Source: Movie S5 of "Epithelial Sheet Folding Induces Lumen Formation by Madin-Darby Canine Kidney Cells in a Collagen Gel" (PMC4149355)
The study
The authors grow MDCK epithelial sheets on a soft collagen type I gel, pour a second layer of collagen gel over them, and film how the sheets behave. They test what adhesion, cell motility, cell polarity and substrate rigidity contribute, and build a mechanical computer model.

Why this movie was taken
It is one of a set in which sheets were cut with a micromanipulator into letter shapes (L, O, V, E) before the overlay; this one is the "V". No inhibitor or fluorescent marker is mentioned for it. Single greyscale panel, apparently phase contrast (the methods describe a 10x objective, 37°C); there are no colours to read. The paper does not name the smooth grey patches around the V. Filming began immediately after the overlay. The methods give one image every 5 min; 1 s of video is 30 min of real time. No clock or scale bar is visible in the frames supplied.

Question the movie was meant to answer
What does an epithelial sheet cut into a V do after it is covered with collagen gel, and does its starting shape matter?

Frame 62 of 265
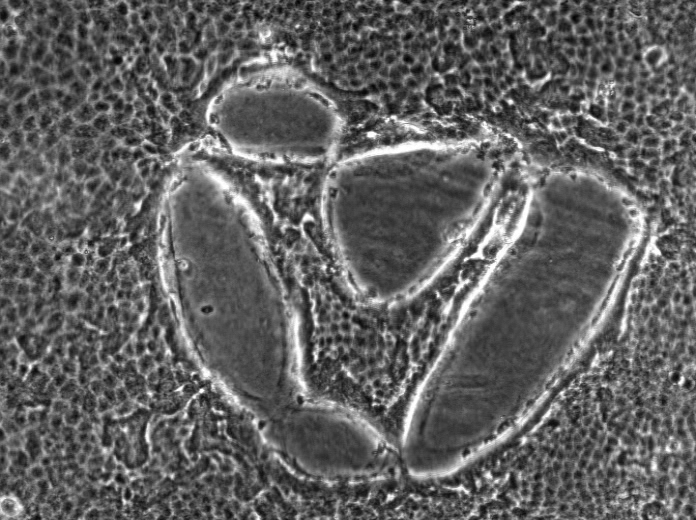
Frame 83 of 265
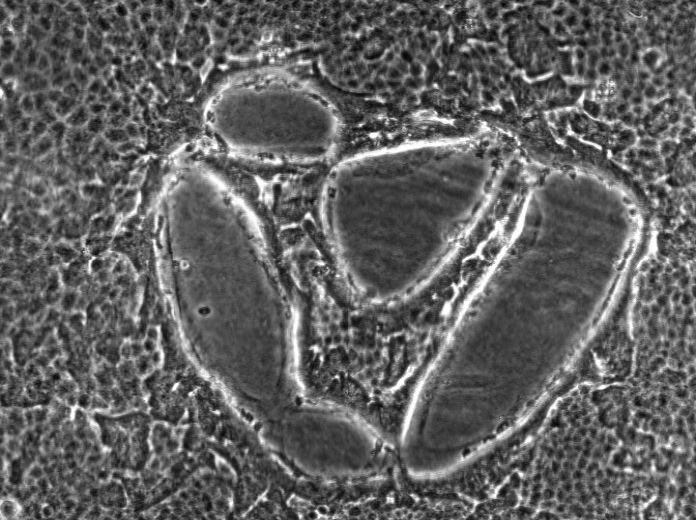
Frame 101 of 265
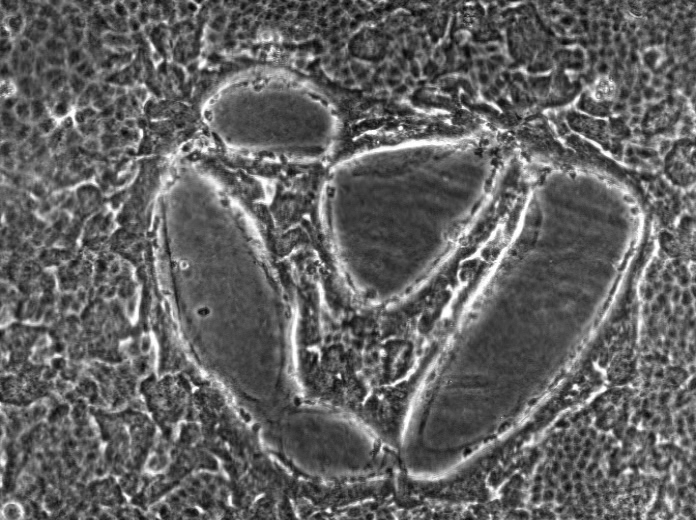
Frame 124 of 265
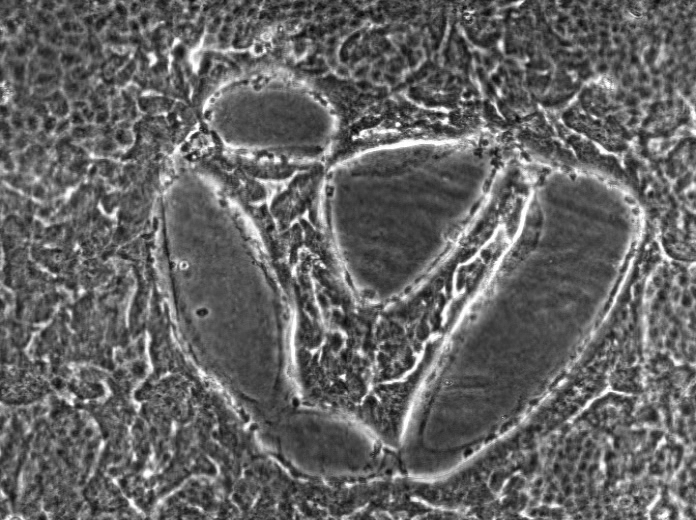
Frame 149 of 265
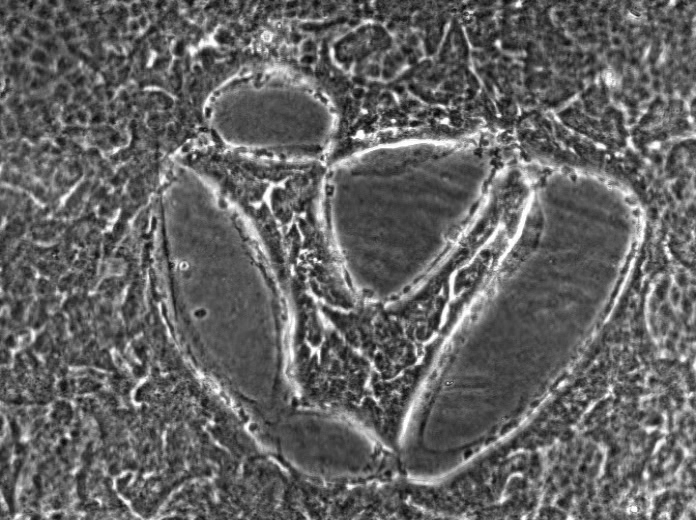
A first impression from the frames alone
The tissue budget does not close: the outline is fixed while a second layer supposedly forms. Frames: the V's outline changes little, yet mottled texture replaces nearly all of the mosaic by about frames 175-198. Inference: if the margins truly turn over and cover the sheet while the lower layer still fills the same outline, total epithelial area must approach double within a few hours. MDCK division is generally too slow to supply this alone (established knowledge). Cells must therefore flatten strongly, or the lower layer must be incomplete, or the mottling is not a complete second layer. This is a quantitative constraint on the folding reading that the notes do not address.

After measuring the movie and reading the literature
Folding sheet needs extra area; authors say flattening
A V-shaped sheet of kidney cells keeps its outline to within about 10% while its regular cell pattern is replaced, and the authors had already noted that covering a sheet with a second layer needs about twice the area and attributed it mainly to flattening of upper-layer cells, although a finished L-shaped sac shows tall cells in both layers.

The V movie alone cannot decide the question it raises: it has no depth, nuclei or drug treatment, so two layers and cell shape in the V are inferred from sister sheets.

What is seen holds for this one V. Its traced area dips to about 0.92 and ends at 1.03-1.06 of the start, while the mosaic breaks up, seams meet along the arms by frames 136-149, and no regular mosaic is left by about frame 198. The paper draws the same sequence. A fixed outline is not general: L, E, S1 and O all shrink, 4 of 4, ending 7-19% smaller. I first called L and E constant by eye; measurement corrected that. A second measure of the V, bare-gel area, rose by 19-20% by frame 101 and disagreed with the tracing, but follows the bright halo.

The first reader's arithmetic is sound: two layers inside an unchanged outline need nearly double the epithelium. With the shrinkage of L or E the need falls to about 1.65-fold. The authors made the same point, stating that the surface area doubles, and tested it. Few cells were dividing midway, folding advanced in roscovitine, and upper-layer cells were mostly flat, lower-layer cells mostly columnar. Strong flattening, one of the reader's three alternatives, is the published answer, and the proposed proliferation block had been done. That makes the finding already reported.

The published answer is not a full balance. It rests on 20 cells sorted as flat or columnar, in other sheets, during folding. In the finished L, two continuous layers are visible in 3 of 3 enlarged regions, but upper cells stand upright, about as tall as those below; Fig. 2C looks similar, and the S10C control upper layer is not plainly flat. The roscovitine colony is also not fully covered at 10 h. Flattening may therefore be temporary, with later division or repacking making up the cells. Nobody counted cells in both layers in the material I read, and I could not. I put folding into two layers in the V at about 90%, flattening as the main area source during folding at about 75%, and flattening alone explaining the finished sac at about 40%.

A side lead is that bright lines appear far from the cut in the surrounding sheet early on, but unseen edges and detector baseline leave it weak.

The nearest other opened paper, on zebrafish retinal pigment epithelium (PMC8530511), shows the same principle of flattening without division during folding. What remains is a small quantitative gap in a known result.

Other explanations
1. Division contributes substantially, especially late. For: upright cells in both layers of the finished L. Against: few mitoses midway and folding in roscovitine, both during the fold, not after closure. About 15% as the main source.
2. The V's mottling is not a complete second layer. For: phase contrast cannot count layers, seams persist to frame 265, mottling also spreads in the surround. Against: the sectioned L and fronts in L, E, S1. About 8%.
3. Lower layer depleted or incomplete. Against: continuous lower layer in the sections seen. About 3%; untested in the V.
4. Outline shrinkage supplies area. For: 4 of 4 other sheets shrink; with L and E at about 0.83, two layers need about 1.65 times the starting area rather than 2 (arithmetic ignoring curvature). Against for the V: it ends at 1.03-1.06. It reduces the demand but does not remove it.

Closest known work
PMC4149355 (source, opened): same sheets, same area-doubling question, answer by flattening; no full balance of cell number and area. 
PMC8530511 (opened, passages): zebrafish retinal pigment epithelium flattens, apical area about eightfold larger, in virtual absence of proliferation during folding; same principle, embryo not culture. 
PMC4571640 (opened, passages): MDCK on viscous Matrigel, cites the source; no area-budget passage found. 
PMC8016639 (opened, passages): MDCK on basement-membrane gel over days; no area budget found. 
Left as new: only small measurements, namely outline shrinkage in 4 of 4 other sheets and the mismatch between flattening midway and upright cells in the finished L. Neither is a new phenomenon.

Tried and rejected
Bare-gel area: disagreed with the tracing and depended on threshold and halo. First S1 area run merged a neighbour at frame 1 (apparent -26%); corrected to -14% at three thresholds. My earlier statement that L and E keep their outlines was by eye and was wrong: measured, both lose 17-19%. Ridge detector followed the S1 front (positive control) but has a high baseline inside the V. Late cell counts in the V were not attempted because overlapping layers cannot be separated in phase contrast.

